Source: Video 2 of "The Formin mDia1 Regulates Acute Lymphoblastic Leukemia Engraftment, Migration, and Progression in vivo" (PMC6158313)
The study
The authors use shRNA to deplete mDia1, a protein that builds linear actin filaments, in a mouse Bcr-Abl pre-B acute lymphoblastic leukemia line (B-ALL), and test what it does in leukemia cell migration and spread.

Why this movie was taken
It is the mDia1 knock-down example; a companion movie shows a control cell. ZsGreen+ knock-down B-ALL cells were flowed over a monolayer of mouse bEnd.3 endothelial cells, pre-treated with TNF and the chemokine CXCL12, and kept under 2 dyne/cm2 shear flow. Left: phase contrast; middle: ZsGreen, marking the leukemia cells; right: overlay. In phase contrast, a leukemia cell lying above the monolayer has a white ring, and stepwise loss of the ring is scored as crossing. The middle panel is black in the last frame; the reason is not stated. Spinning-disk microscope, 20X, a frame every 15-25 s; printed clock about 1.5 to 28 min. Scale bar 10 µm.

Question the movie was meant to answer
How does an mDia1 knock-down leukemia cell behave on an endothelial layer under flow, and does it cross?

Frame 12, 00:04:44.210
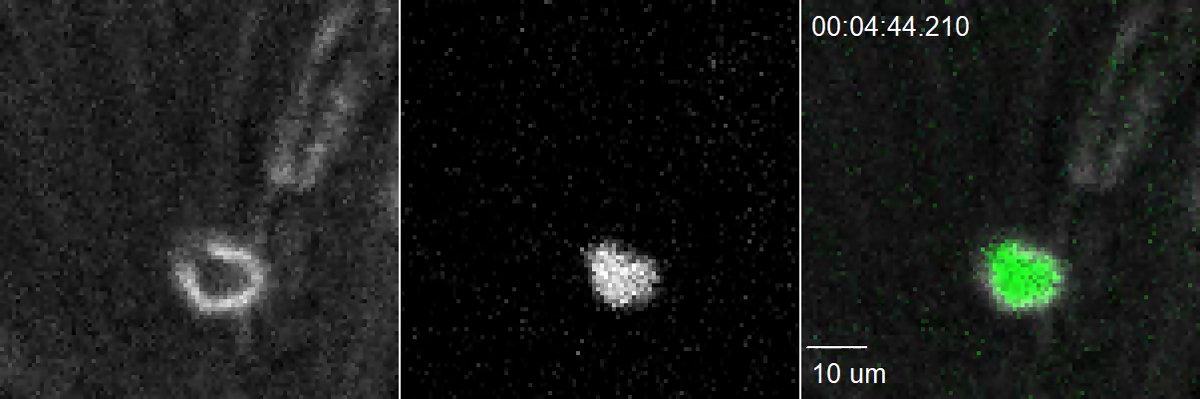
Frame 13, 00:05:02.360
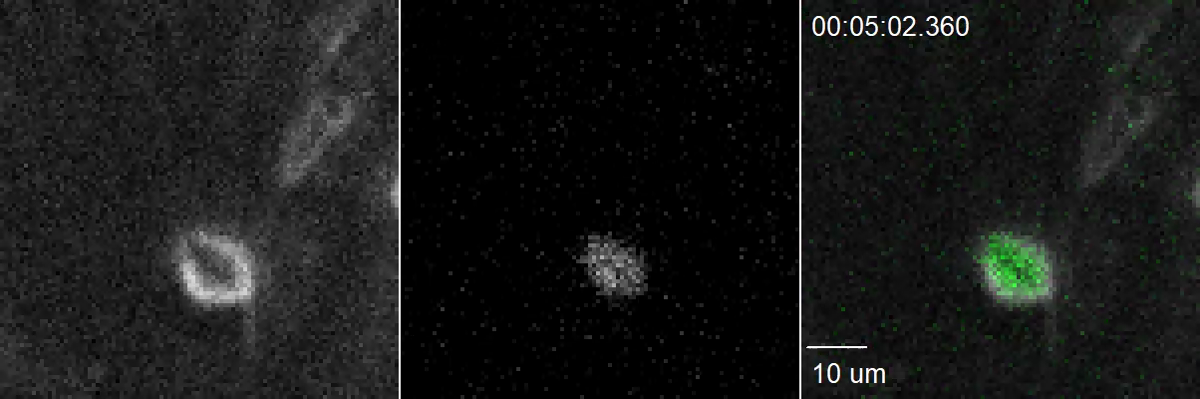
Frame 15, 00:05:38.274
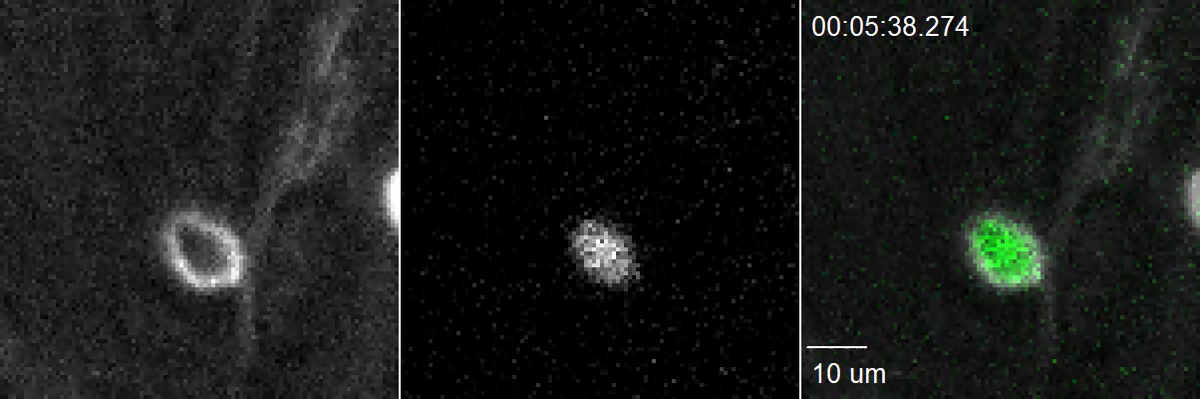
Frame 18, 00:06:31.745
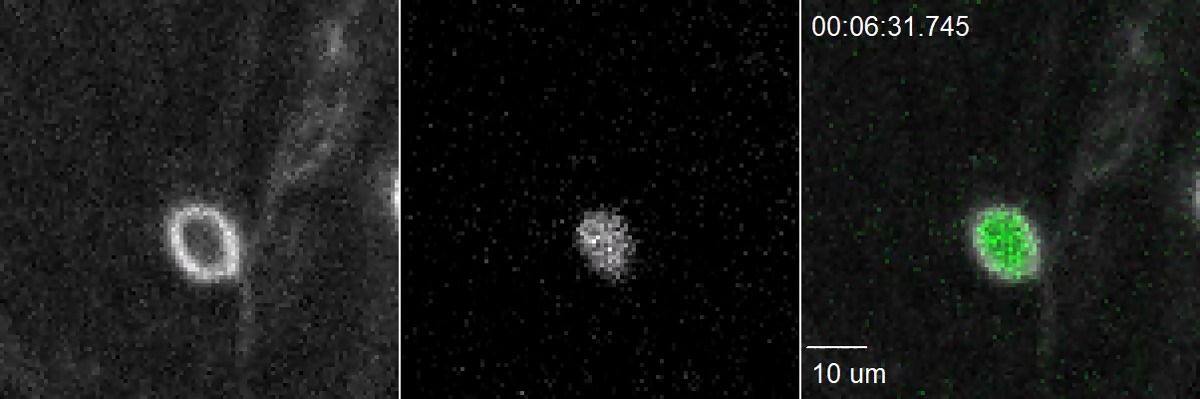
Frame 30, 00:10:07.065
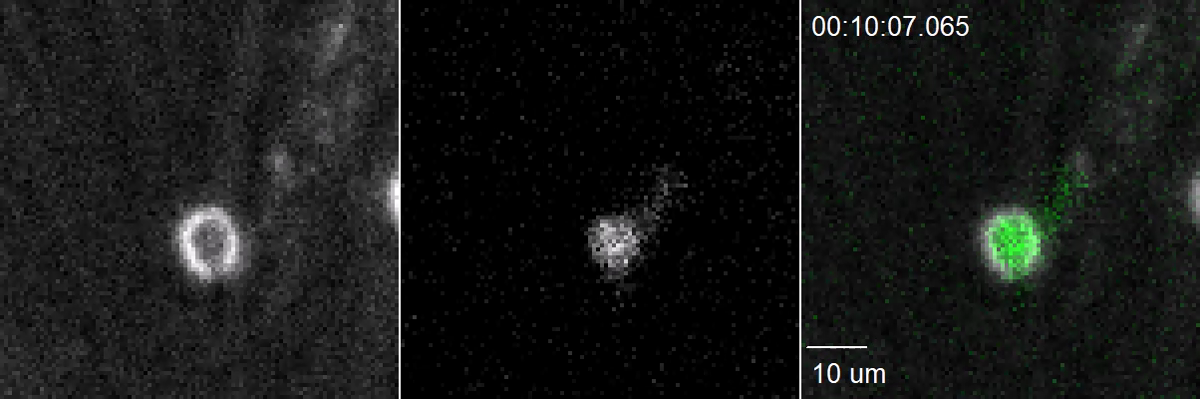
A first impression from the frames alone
An endothelial loop closes and the ridge fades as the leukemia cell sends a process to that site. Seen: the open phase-bright endothelial loop narrows from the start, is a compact bright mass by 7:25, and by 8:01 a small bright spot lies nearby, closer to the cell. The thin ridge running past the cell fades between about 7:25 and 8:54. In the same interval the dim ZsGreen process appears and grows toward this place. At 10:07-10:24 its tip lies at or next to the spot, and the spot remains at 11:18 after most of the process has withdrawn. Inference: the endothelium may be remodelling a margin or closing a gap, and the cell may be probing that site. The reverse is possible, with the process pressing the ridge flat. The loop began narrowing before the process, so the cell need not be the cause. This coupling is not explained in the notes. Chance and focus drift remain real alternatives.

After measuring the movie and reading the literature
Vessel-lining ridge fades beside a probing leukemia cell
In one movie of one knock-down leukemia cell, a ridge in the vessel-lining layer faded within about a minute or two of the cell pushing out a thin process beside it and did not fully return; whether the cell caused this is untested, and the apparent change of a loop into a clump and then a spot was partly a focus effect.

No test of cause was possible, and the only other movie speaks against a general rule. The account below concerns one knock-down cell, one ridge and one process.

The ridge fading is real (1 of 1). Contrast was steady to frame 22, then fell to about a fifth by frames 29-35, in both focus phases. I then asked how often any margin fades like this. Of 9 tracked segments in this movie, 1 faded fully, and it was the ridge beside the cell; in the control movie, 0 of 22 did. Fading this complete is therefore uncommon here. But the ridge was chosen because the cell lay there, the segments are not independent, the far end keeps some contrast, and other segments waver. In the control movie a cell crossed at a ridge that stayed, so a cell-adjacent ridge faded in 1 of 2.

The process first rises above background in frame 22, about 45 s before the midpoint of fading. Its footprint was phase-dark only while occupied. Rotating the same mask around the cell did not reproduce this at 17 other angles, which makes a halo shadow less likely; in dim-focus frames the darkening against the earlier level is small. In the control, a cell part that has crossed is also green and phase-dark. I infer that the process lay beneath the endothelium. A junction label would be needed to show it.

The loop story is largely not a sequence. The loop narrowed mainly before the process. 'Mass' belongs to dim-focus frames; 'spot' tends to bright ones, but that half fails a circular-shift test. The spot aperture is already bright in frames 1-5 and is no brighter while the process touches it.

Did the cell cause the fading? Seen: closeness in time and place. Untested: cause and mechanism. Against: the loop moved first, and no green lay on the lower ridge as it faded. TNF-treated endothelium is reported to remodel its junctions by itself. I rate independent remodelling slightly above a contribution from the cell.

Figure 2B shows this cell, arrows the process and reports a failed crossing; the loop and its loss are visible but I found no mention of them. Failed crossings with projections under bEnd.3 cells are known for myosin-IIA and FMNL1 loss. What remains new is one unlabelled case of a margin fading beside such a process. It is worth a VE-cadherin label and repeat cells, no more.

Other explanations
1. Independent remodelling of TNF-treated endothelium that coincides with the process, about 0.45. For: loop narrowing starts first, no green on the lower ridge, no full recovery; gap/lamellipodia cycling after TNF is published. Against: full fading is rare here, 1 of 9 segments in this movie and 0 of 22 in the control, and that one is beside the cell; but the ridge was picked because it lay there, and segments are not independent. 
2. Focus change: explains much of the mass/spot alternation, not the ridge fade, which holds in both phases. A local height change cannot be excluded. 
3. Process pressing the ridge flat: unlikely as sole cause, about 0.1. 
4. Halo shadow causing the phase-dark footprint: now less likely, since other angles do not reproduce it. 
5. Spot as process tip: unlikely; it pre-dates the process and is not brighter during contact.

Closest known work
Nearest: PMC3777879 (passages opened), myosin-IIA-null T cells on bEnd.3 under the same flow insert projections underneath the endothelium, keep the ring and fail to cross. Same failed crossing; cell and protein differ. PMC7308091 (passages opened): the same with FMNL1-null T cells. PMC8437435 (passages opened): neutrophils cross beneath endothelial junctional membrane protrusions, whose dynamics rise after a crossing. PMC12454053 (passages opened): TNF-driven gap/lamellipodia cycling. PMC8218694 (opened): sub-endothelial pseudopodia of melanoma. PMC11486666 (listed in a check, not opened). What is left as new: one case of a margin fading beside a failed process and not fully returning; not found in the passages read, which is not proof of absence.

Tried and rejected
Maximum-in-box spot score did not separate focus phases (rho -0.07), replaced by fixed aperture, which is itself inside the shift range. Ridge contrast against focus: rho -0.35, inside shift range. First neighbouring-line control seemed to fade by frames 50-60 through drift out of its window; tracked version keeps its top segment, though a lower segment weakens late. Video 1 left ridge arm is contaminated or weak (0.2-0.6) and not used. Upper-ridge fade (0.62 to 0.23, partial return at 36-37) is not relied on, being close to halo and process. A later process appears near the old lower-ridge line (x 237-245 against 246-247 in frames 32-39) but drifts to x 230-233 later, so 'follows the ridge' is dropped. Null segments overlap in part: two V2 seeds track the same line.

